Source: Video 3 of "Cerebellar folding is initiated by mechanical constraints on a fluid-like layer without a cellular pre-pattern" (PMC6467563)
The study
The authors use the embryonic mouse cerebellum to test physical models of brain folding. They measure growth, stiffness, tension and cell behaviour around the time folding starts, in the external granule cell layer (EGL), an outer layer of proliferating granule cell precursors, and in the core beneath it.

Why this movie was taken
To follow individual EGL cells live at the stage when folding begins. It shows a live 250 µm slice of an E16.5 cerebellum, cultured on an insert, from an Atoh1-CreER/+; R26 Ai75/+ embryo. Tamoxifen given two days earlier switches on nuclear tdTomato in a scattered fraction of EGL cells, so the grey-white objects are labelled nuclei; unlabelled cells are not visible. Single panel, confocal image stacks about every 3.5 min for 5 h. No clock is printed and many file frames are repeats. The scale bar is unlabelled; the matching figure gives 20 µm.

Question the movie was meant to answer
How do individual cells in the EGL behave over several hours, on their own and relative to their neighbours?

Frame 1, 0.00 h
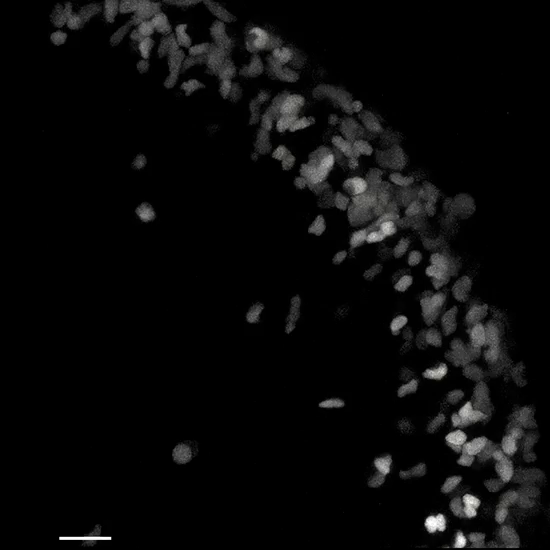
The external granule layer is a sheet of granule cell precursors that came from the rhombic lip, spread over the cerebellar surface beneath the pia, and keep dividing there under Sonic hedgehog, known from other work to come from Purkinje cells below. At E16.5 this layer expands over a core that grows differently, and folding is starting. How the layer carries that growth depends on its cells: if they hold their neighbours, it should act more like an elastic sheet; if they slip past one another, it can flow and relax stress. Following single nuclei for hours tests this.

Here the Atoh1 lineage marks a curved, several-nuclei-deep band, roughly 30–40 µm thick by the figure's scale, along the convex outer surface. Apparent gaps within it are probably occupied by unlabelled cells, and some overlapping nuclei may lie at different depths. Nuclear shapes are mixed: round, bean-shaped and elongated, with long axes pointing in many directions. Such variety would suit cells squeezing between neighbours, but one frame cannot show movement. Compact bright pairs may be recent sisters or chance neighbours. A few isolated nuclei, some spindle-shaped, lie in the core; they are Atoh1-lineage cells that probably left the layer or never joined it.

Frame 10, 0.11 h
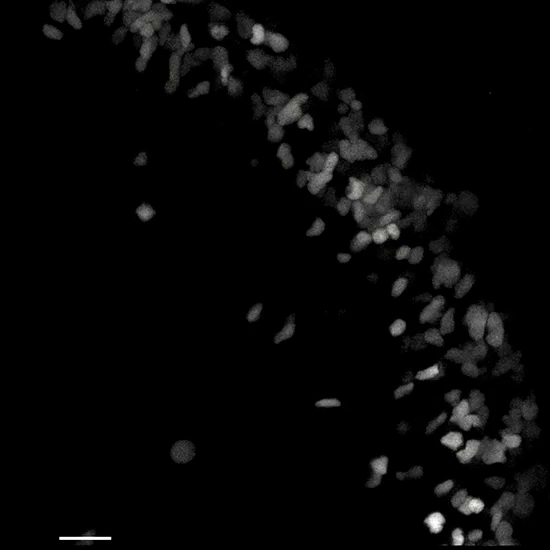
The granule cell precursors are moving independently, and quickly, within the layer. In about 6.5 minutes one nucleus in the outer part of the band slides roughly 8 µm inward along the layer, past a bright neighbour that barely shifts, and ends up overlapping a dimmer nucleus. Elsewhere a pair near the surface draws closer together, while other nuclei move only 1–3 µm. Because these displacements differ among neighbours and two core nuclei stay almost fixed, slice drift cannot explain them.

Nuclei also change shape as they move. In the core, an elongated nucleus shifts about 7 µm: its body goes first, leaving a thin tail that then partly shortens. This looks like a nucleus pulled through a tight space, probably by actomyosin and microtubule motors acting in bursts, although the cytoplasm is unlabelled. It also supports reading the mixed nuclear shapes as squeezing. Lasting neighbour exchange is not yet shown, since overlapping nuclei may sit at different depths and this interval spans only a few minutes.

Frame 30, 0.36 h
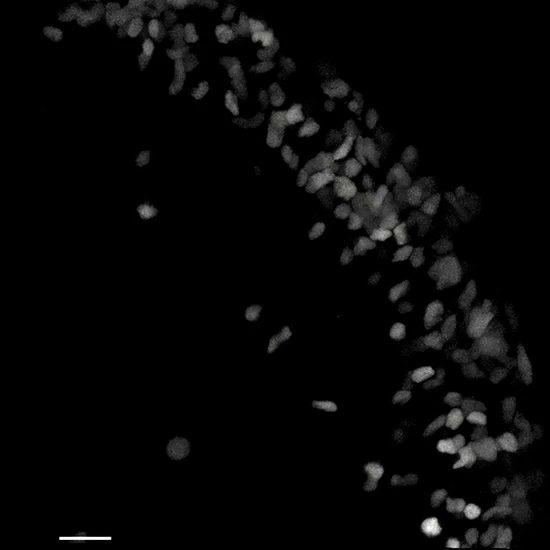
The granule cell precursors are now parting from neighbours as well as moving past them, so contacts in this layer look short-lived. At the outer surface one nucleus slides about 15 µm along the layer in 15 minutes, roughly 1 µm per minute, advancing throughout and stretching into a thin spindle parallel to the pia. Deeper in, two touching bright nuclei come apart and leave a dark gap, probably filled by unlabelled cells; nearby nuclei barely shift. Slippage like this would help the layer flow, though two nuclei parting is not yet wholesale mixing.

One elongated nucleus near the surface becomes rounder, wider and dimmer within minutes and stays so. The nuclear tdTomato has probably spread through the cell as the nuclear envelope broke down for mitosis, though overlap or a change in depth could look similar; no daughters have appeared.

In the core, the elongated nucleus advances about 4 µm further inward, away from the EGL.

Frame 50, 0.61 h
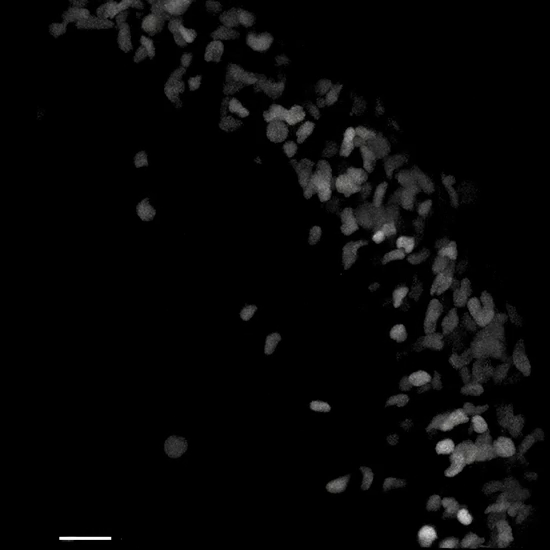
A granule cell precursor divides within the layer, so growth and cell movement proceed together. A broad, dim cell in mid-layer, about 11 µm wide and rounded since the first minutes, gives way by 0.42 h to two rounded bodies. One image later, about 4 minutes on, two compact nuclei stand roughly 9 µm apart, both brighter than the cell they replaced. This fits tdTomato returning to the daughter nuclei as their envelopes re-form. They then drift to about 11–12 µm apart on a line oblique to the surface, which would add to the layer's thickness as well as its area; a dim nucleus between them leaves some doubt about sister identity. The cell that rounded up near the surface is a different one, still broad and dim. At the EGL's inner edge, another elongated nucleus rounds up and dims, possibly entering mitosis.

Just beneath the layer, two overlapping nuclei part. The brighter barely moves at first, then jumps inward, covering roughly 12–14 µm in about 8 minutes and becoming a teardrop with its point trailing toward the EGL. No rounded, dim phase precedes this, so it looks like migration rather than division. The long core nucleus meanwhile shortens and advances only about 3 µm, supporting movement in bursts.

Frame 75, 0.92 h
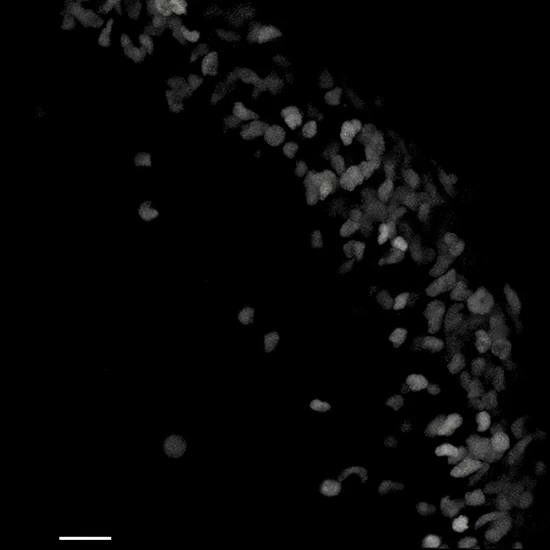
The granule cell precursors keep travelling along the layer while their neighbours stay behind, so slippage is sustained rather than a brief jostle. Beside the pia, the spindle-shaped nucleus that slid earlier, after a pause, glides about 20 µm farther along the surface in 19 minutes, again near 1 µm per minute on average, while nuclei just beneath it shift only a few micrometres.

A second precursor probably divides. The cell near the surface that had rounded and dimmed gives way at 0.67 h to two compact nuclei about 7 µm apart, lying across the layer; one is clearly brighter than the cell before, so chance overlap is not excluded. Chick precursors likewise round up completely before dividing (PMC6811643). By contrast, a V-shaped nucleus nearby closes through a ring into a disc about 10 µm wide without dimming, and the rounded, dim nucleus at the EGL's inner edge has produced no daughters.

In the core, the teardrop nucleus rounds up and slows to about 3 µm. Behind it, a crescent-shaped nucleus stays nearly still, then within about 6–9 minutes sends its tip inward and bends into an arch reaching the first. Such bending suggests a soft nucleus drawn around an obstacle, perhaps along a shared route.

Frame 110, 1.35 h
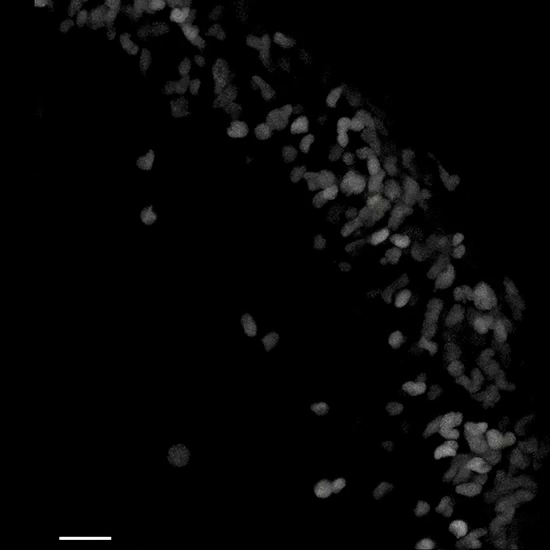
Precursor movement looks stop-and-go, and contacts in the layer are of mixed duration. In the core, the arched nucleus drew its trailing limb in within about 4 minutes and became compact against the nucleus ahead. The pair then shifted only about 3 µm in 20 minutes. This suggests a stretched nucleus pulled through a gap and recoiling once free, with both cells then pausing, perhaps at a shared obstacle.

At the EGL's inner edge, an elongated nucleus slides onto the dim, rounded one; the two overlap as a body about 12 µm long, then part by 1.29 h, leaving the rounded nucleus about 6–7 µm closer to the pia and still round. That looks like one cell pushing past another, not a division. Nearby, two bright nuclei stay within 7–8 µm of each other throughout, one rotating to lie along the layer, so not every contact is quickly lost. The spindle-shaped nucleus beside the pia, which had been gliding, now hardly moves: the same cell alternates travel and rest without losing its elongated shape.

The 10 µm disc near the surface still has not split, weakening the mitosis reading. Two compact nuclei about 5 µm apart emerge from a lobed one nearby, either sisters or overlapping cells parting.

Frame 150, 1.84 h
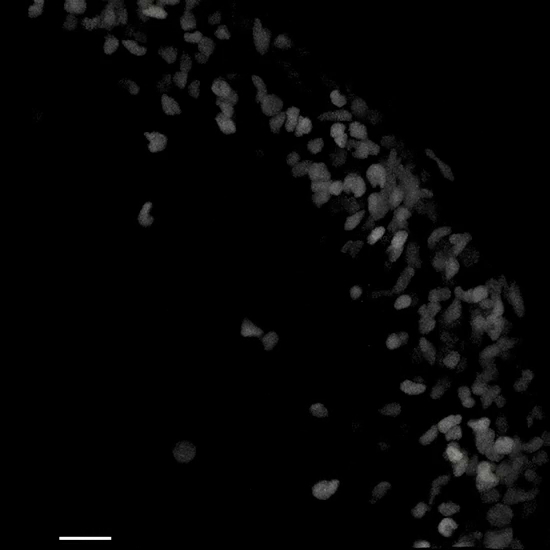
Stop-and-go movement continues, and one core cell travels toward the EGL, so core migration is not simply inward. Beneath the thinner part of the layer, a nucleus holds still for about 10 minutes, covers roughly 6–7 µm toward the EGL in the next 10, then pauses. Its neighbour stays in place while bending into a crescent, which rules out drift and shows that a nucleus can deform without its cell advancing. Such bursts probably reflect intermittent motor pulling, perhaps along a local process or fibre.

In the layer, three bright nuclei along the inner edge shift only 1–2 µm in half an hour, while dimmer nuclei farther out rearrange. Mobility therefore differs between cells, and a mobile fraction may be enough to let the layer flow. Outside it, a spindle-shaped nucleus straightens and draws its bulk along its thin end while another stays put.

A broad, dim, rounded body, about 10 µm wide, appears in the outer layer by 1.60 h and persists. It is a mitosis candidate, though no daughters have appeared.

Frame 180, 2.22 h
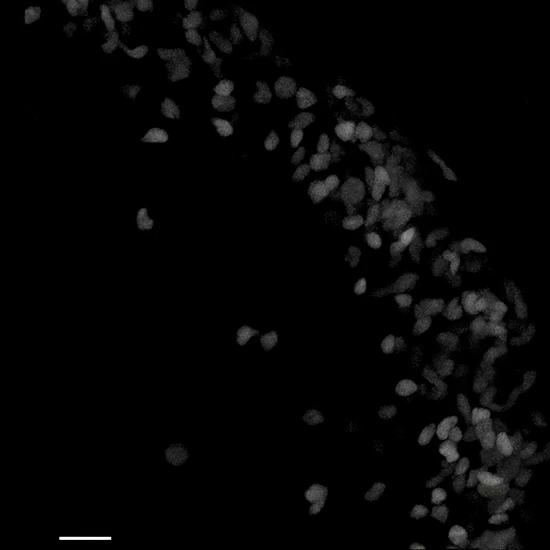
A granule cell precursor divides in the outer layer, with the clearest sequence yet. The broad, dim, rounded cell seen earlier stretches into a bar at about 1.97 h and by 2.03 h has become two compact nuclei about 8 µm apart, lying roughly along the layer. Over the next 10 minutes both become clearly brighter than the mother cell, as tdTomato should when it returns to re-forming nuclei. Another cell prepares to follow: a bright, notched nucleus in the inner part of the layer fills out into a disc, then dims and broadens to about 9–10 µm by 2.15 h, staying almost in place.

Neighbours also change places. Beneath the layer, the dim nucleus that had rested on the EGL side of a brighter partner slips past it between about 2.03 and 2.28 h, ending on the inner side while still touching. In the layer, a spindle-shaped nucleus appears to slide into a gap between parting neighbours, which would be intercalation, although crowding makes this one uncertain.

Deeper in the core, two nuclei that touched at about 1.84 h come apart; the inner one shifts 2–3 µm, its point trailing toward its neighbour, which stays behind. The spindle outside the layer barely moves.

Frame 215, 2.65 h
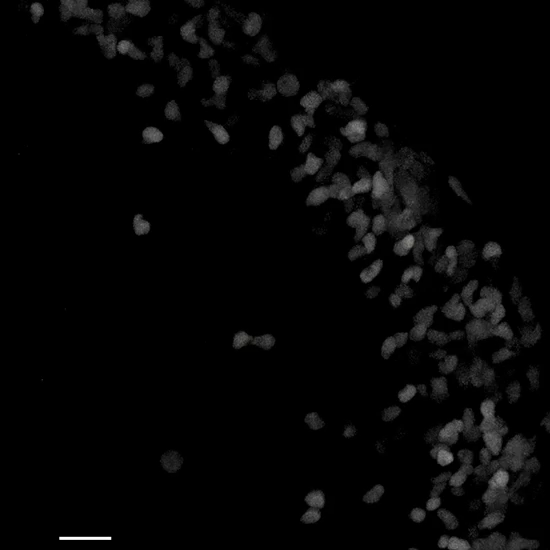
The precursors again move in bursts, each on its own timing. Beside the pia, one nucleus extends along the surface to about 13 µm, then its rear catches up: it rounds to about 7 µm, some 8 µm from its start. That looks like a soft nucleus pulled from the front and recoiling. The spindle just outside the layer, nearly parked before, advances about 8 µm in two quick steps within about 7 minutes. At the inner edge a nucleus waits about 15 minutes, then advances 6–7 µm toward the pia, so some cells travel outward.

In the core, the trailing cell of the deeper pair now follows: its nucleus stretches toward the leader until their tips nearly touch, perhaps along a shared route.

Another precursor probably divides. The dim disc in the inner part of the layer loses its shape at about 2.36 h, lengthens into a brighter bar by 2.46 h, and by 2.59 h leaves two compact nuclei about 7 µm apart, brighter than the disc and lying across the layer. A neighbour pressed against them leaves some doubt about which nuclei are daughters. Another disc nearer the surface, round for well over an hour, stays undivided; rounding alone is poor evidence of mitosis.

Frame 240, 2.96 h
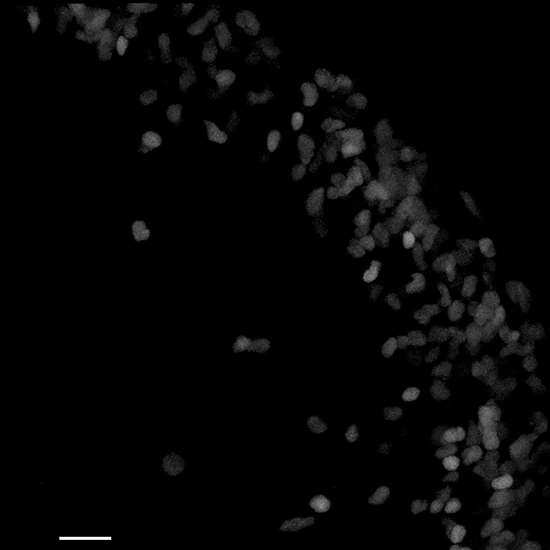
The precursors keep making and breaking contacts, in the core as well as in the layer. Two touching core nuclei part: within about 13 minutes the dimmer one stretches to about 13 µm and slides roughly 6 µm inward, then nearly stops, while its brighter partner rounds up in place. Farther in, the trailing cell closes the narrow gap to its stalled leader until the nuclei meet, so neither pair moves as a unit.

At the EGL's inner edge, an elongated nucleus swings from crossing the layer to lying along it while moving only 2–3 µm, so cells also reorient without travelling. Just outside the layer, the spindle glides about 7 µm along the surface, now gradually rather than in a jump.

The disc near the surface fades at about 2.80 h and is gone by 2.86 h without identifiable daughters. Division or loss from the imaged depth could explain this. The dim, round core nucleus stays whole, again showing that roundness alone does not signal mitosis.

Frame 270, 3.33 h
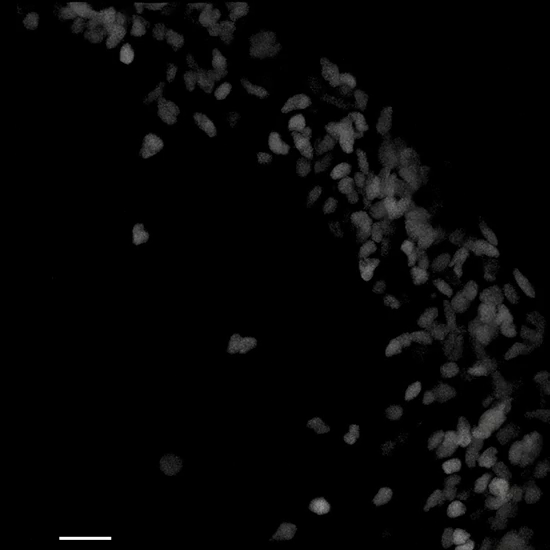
The precursors keep rearranging by repeated cycles of stretching and catching up. The stretched core nucleus that had nearly stopped moves again: its rear draws in about 7 µm while its tip gains only about 3 µm, leaving a shorter teardrop. Farther in, the trailing cell closes onto its stalled leader until their nuclei overlap within about 11 minutes; when two lobes reappear they are equally bright, so which cell now leads is uncertain. This fits intermittent pulling on soft nuclei, perhaps along a shared route.

The spindle just outside the layer glides about 13 µm along the surface, fairly steadily, and comes up against the layer's outermost nuclei. In the layer, one nucleus shifts about 6 µm and turns beside a bright neighbour that barely moves, so contacts also form.

At the EGL's inner edge, a long nucleus dims, bends into a crescent, then gives way to two nuclei about 7 µm apart. Without a clear rounded phase, overlapping cells parting seems likelier than division. A ragged, dim body about 12 µm wide in the outer layer is a new mitosis candidate, without daughters.

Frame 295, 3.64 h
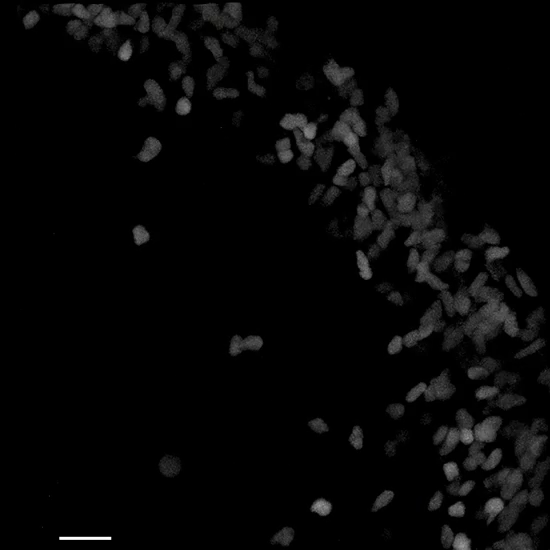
The precursors go on moving by stretching first and travelling second. Just beneath the layer, an elongated nucleus thins in place for about 9 minutes, jumps about 6 µm parallel to the surface within one image interval of about 4 minutes, then advances to about 11 µm in all and rounds up. Nearby core nuclei barely move. This sequence fits traction building ahead of a soft nucleus until it slips through a gap; in other work, granule neurons advance in such two-stroke bursts, pulled by actomyosin and microtubules in the leading process (PMC5331215). At the EGL's inner edge, a notched nucleus instead straightens into a slender rod while shifting only about 2 µm, so the cell may be under load without travelling.

The overlapping core pair draws into a dumbbell, and its brightness order is now reversed: the brighter nucleus lies on the EGL side and the dimmer one on the inner side. The follower has therefore probably slid past its stalled leader, another exchange of neighbours, although a change in depth could also alter brightness.

The ragged, dim mitosis candidate lasts until about 3.59 h, then several small nuclei occupy its area. Division is possible, but daughters cannot be told from neighbours. A bright, bean-shaped nucleus at the inner edge becomes two compact nuclei about 5 µm apart without dimming first; parting of overlapping cells therefore seems likelier than division.

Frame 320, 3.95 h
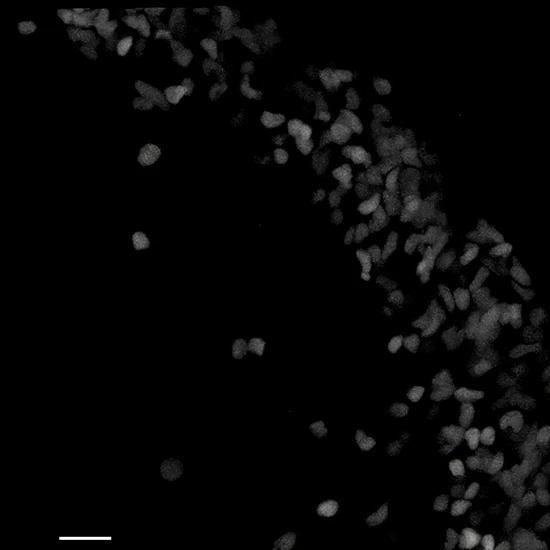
The precursors go on exchanging neighbours through uneven local movement. In the inner half of the layer, one nucleus advances about 6–7 µm inward in roughly 12 minutes, stretches to about 12 µm, and meets a broad nucleus whose contact on the opposite side is opening. Nearby, a large bright nucleus elongates and resolves into two. One stays beside a bright neighbour while the other moves outward until they are about 10 µm apart, and curls into an arch. With no dim, rounded phase, overlapping cells parting is likelier than division.

At the inner edge, a nucleus leaves its cluster mostly in one step, about 7 µm in 3 minutes, while the rod nearby bends and pinches near its tip without travelling. Farther along, a bright core nucleus moves about 6 µm toward the EGL, so traffic beneath the layer remains two-way.

The core dumbbell becomes two compact, touching nuclei with little net change in spacing, probably as tension on them eases.

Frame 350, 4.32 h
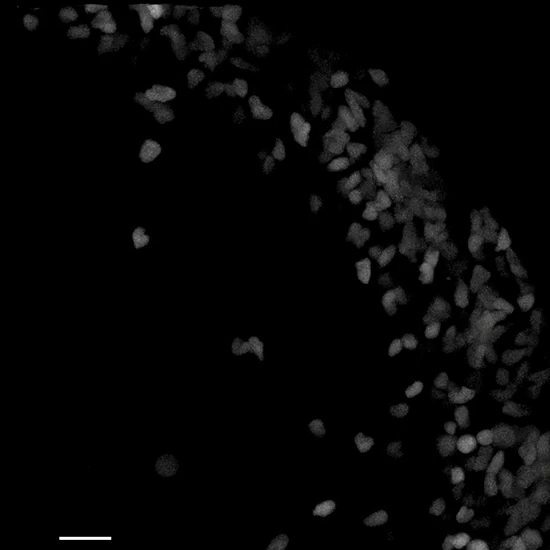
The precursors keep testing and dropping contacts, and one nucleus gives the clearest view yet of passage through a tight gap. At the EGL's inner edge, the pinched rod shifts its bulk through its neck into the tip over about 15 minutes. Its rear then draws in, leaving a compact nucleus moved only about 2 µm. This fits a soft nucleus pulled through a constriction, so the earlier pinching was probably the start of passage.

Nearby, a nucleus reaches a bright neighbour by 4.07 h and is stretched to roughly 13 µm at 4.20 h. Within about 4 minutes it has parted and rounded, ending about 7 µm behind its starting point. Beneath the thinner part of the layer, two touching nuclei separate in opposite directions, from about 6 to 14 µm apart, and the brighter slides over another pair.

The core dumbbell stays joined, so some contacts last more than an hour. Within the layer, the nucleus that had curled into an arch fills out by 4.07 h, loses about a third of its brightness and stays a dim body 9–10 µm wide, as expected if its envelope has broken down for mitosis. A bright nucleus near the inner edge also rounds, to about 8 µm, but without dimming.

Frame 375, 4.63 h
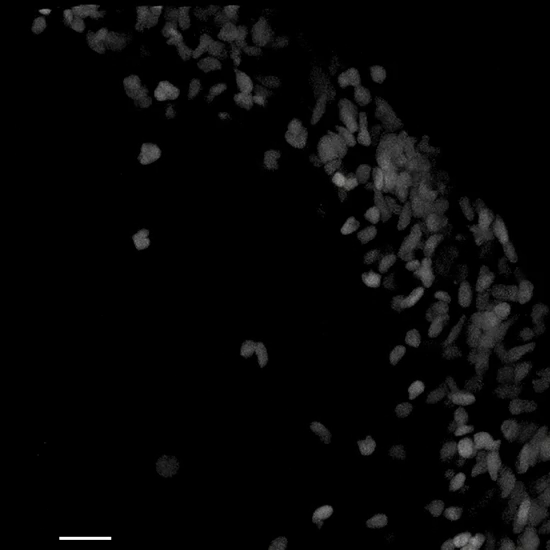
A precursor in the layer divides while others keep shifting around it. The former arch, a dim body 9–10 µm wide since about 4.2 h, shows two parts at 4.44 h and by 4.50 h two compact, brighter nuclei about 10 µm apart, on a line oblique to the surface. Rounding, dimming, splitting and brightening in order make this division rather than overlapping cells parting. Daughters placed obliquely would add to the layer's thickness as well as its area; chick precursors also divide in more than one plane (PMC6811643).

In the core, the long-lived pair rearranges without separating. The inner nucleus moves about 3–4 µm toward the EGL and closes on its partner, while the outer one unfolds from an arch into a rod and swings sideways, so they rotate about each other more than they travel together. Other core nuclei shift about 1 µm or less, so this is not drift.

At the EGL's inner edge, a dim, lobed nucleus becomes bilobed and by 4.53 h resolves into two compact nuclei about 7 µm apart, and two small, bright nuclei emerge from a cluster. Either could be division, but without a clear rounded phase overlapping cells parting remains possible. A broad disc about 11 µm wide is a new mitosis candidate.

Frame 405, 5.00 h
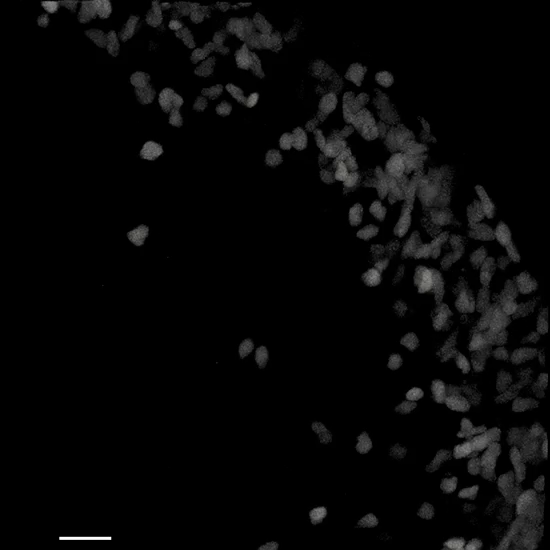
The precursors still change partners as the movie ends, so even long-held contacts are temporary. The core pair holds until about 4.81 h, then comes apart from 4.88 h into two compact nuclei about 6–7 µm apart, after nearly two hours of contact. At the EGL's inner edge, a bright rod barely moves for nearly 20 minutes, then jumps about 7–8 µm toward the pia in the last 4 minutes and overlaps a neighbour, again fitting intermittent pulling.

The broad mitosis candidate gives way to several smaller nuclei by 4.69 h; division is possible, but crowding hides its daughters. The dim, round core nucleus fades to nothing between 4.88 and 5.00 h without fragments or daughters, probably leaving the imaged depth, though death is possible.

Over five hours, neighbours moved independently and repeatedly exchanged. That supports a layer able to flow and relax stress, although the movie measures neither stress nor folding.

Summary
The external granule layer is a dividing sheet of granule cell precursors whose cells keep moving past one another as the sheet grows. At 0.11 h nuclei were already moving independently. One spindle-shaped nucleus beside the pia glided at about 1 µm per minute around 0.11–0.36 h and again by 0.92 h, rested for more than an hour between runs, and ended about 65 µm along the surface from its start. Movement was largely stop-and-go: nuclei stretched, paused, jumped several micrometres and recoiled, as if pulled through tight gaps, probably by actomyosin or microtubule motors. One nucleus moved its bulk through a neck at about 4.1–4.3 h. Mobility was uneven: some nuclei shifted only 1–2 µm in half an hour.

Division continued alongside this. Three precursors rounded, dimmed and gave two compact, brighter nuclei (0.42, 2.03 and 4.50 h), and two more probably did (0.67 and about 2.5 h). Daughters lay along, oblique to or across the layer, so division can add thickness as well as area. Beneath the layer, sparse Atoh1-lineage cells travelled inward and back toward it. A core pair stayed in contact from about 3.0 to 4.8 h, then separated.

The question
Individual precursors move in their own directions and in bursts, changing nuclear shape, dividing and exchanging neighbours over minutes to hours. Neighbours do not travel as a fixed sheet, and almost stationary nuclei beside moving ones rule out drift as the cause. In the authors' tracked copy of this movie, of pairs starting within 10 µm (in projection), about 60% were still that close after 30 minutes, half after an hour and a third after two. The movie answers clearly for independent motion and well for neighbour exchange. It is only partial for true exchange rates and division rates, because unlabelled cells are invisible, the tracked cells are a chosen subset and overlapping nuclei may lie at different depths. The behaviour supports a layer that can flow and relax stress, but neither stress nor folding is measured.

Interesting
1. Core cells of the Atoh1 lineage move both inward and outward (1.84, 3.95 h). They may be early-leaving granule cells or another rhombic-lip type exploring before settling. The two-way movement is clear; identity is a guess. Test: track them in 3D, then stain the slice for Pax6, NeuroD1 and Tbr2.

2. Core cells overtake one another. One dim nucleus slipped past its brighter partner at 2.03–2.28 h; in a second pair the nuclei overlapped at about 3.1 h and reappeared with their brightness order reversed, so the follower probably passed its stalled leader. They may share a fibre or process. I am fairly sure of the first, less of the second, since depth also changes brightness. Test: label membranes and radial glia, give cells different colours, and disturb candidate adhesion molecules.

3. Nuclei stretch before jumping, and one passed its bulk through a neck (3.64, 4.32 h). Nuclear softness and motor pulling may therefore limit how readily the layer flows. I am confident of the shape changes, moderately of the mechanism. Test: inhibit myosin II or dynein, or raise lamin A in scattered cells, then measure jump rate, neighbour exchange and tissue relaxation.

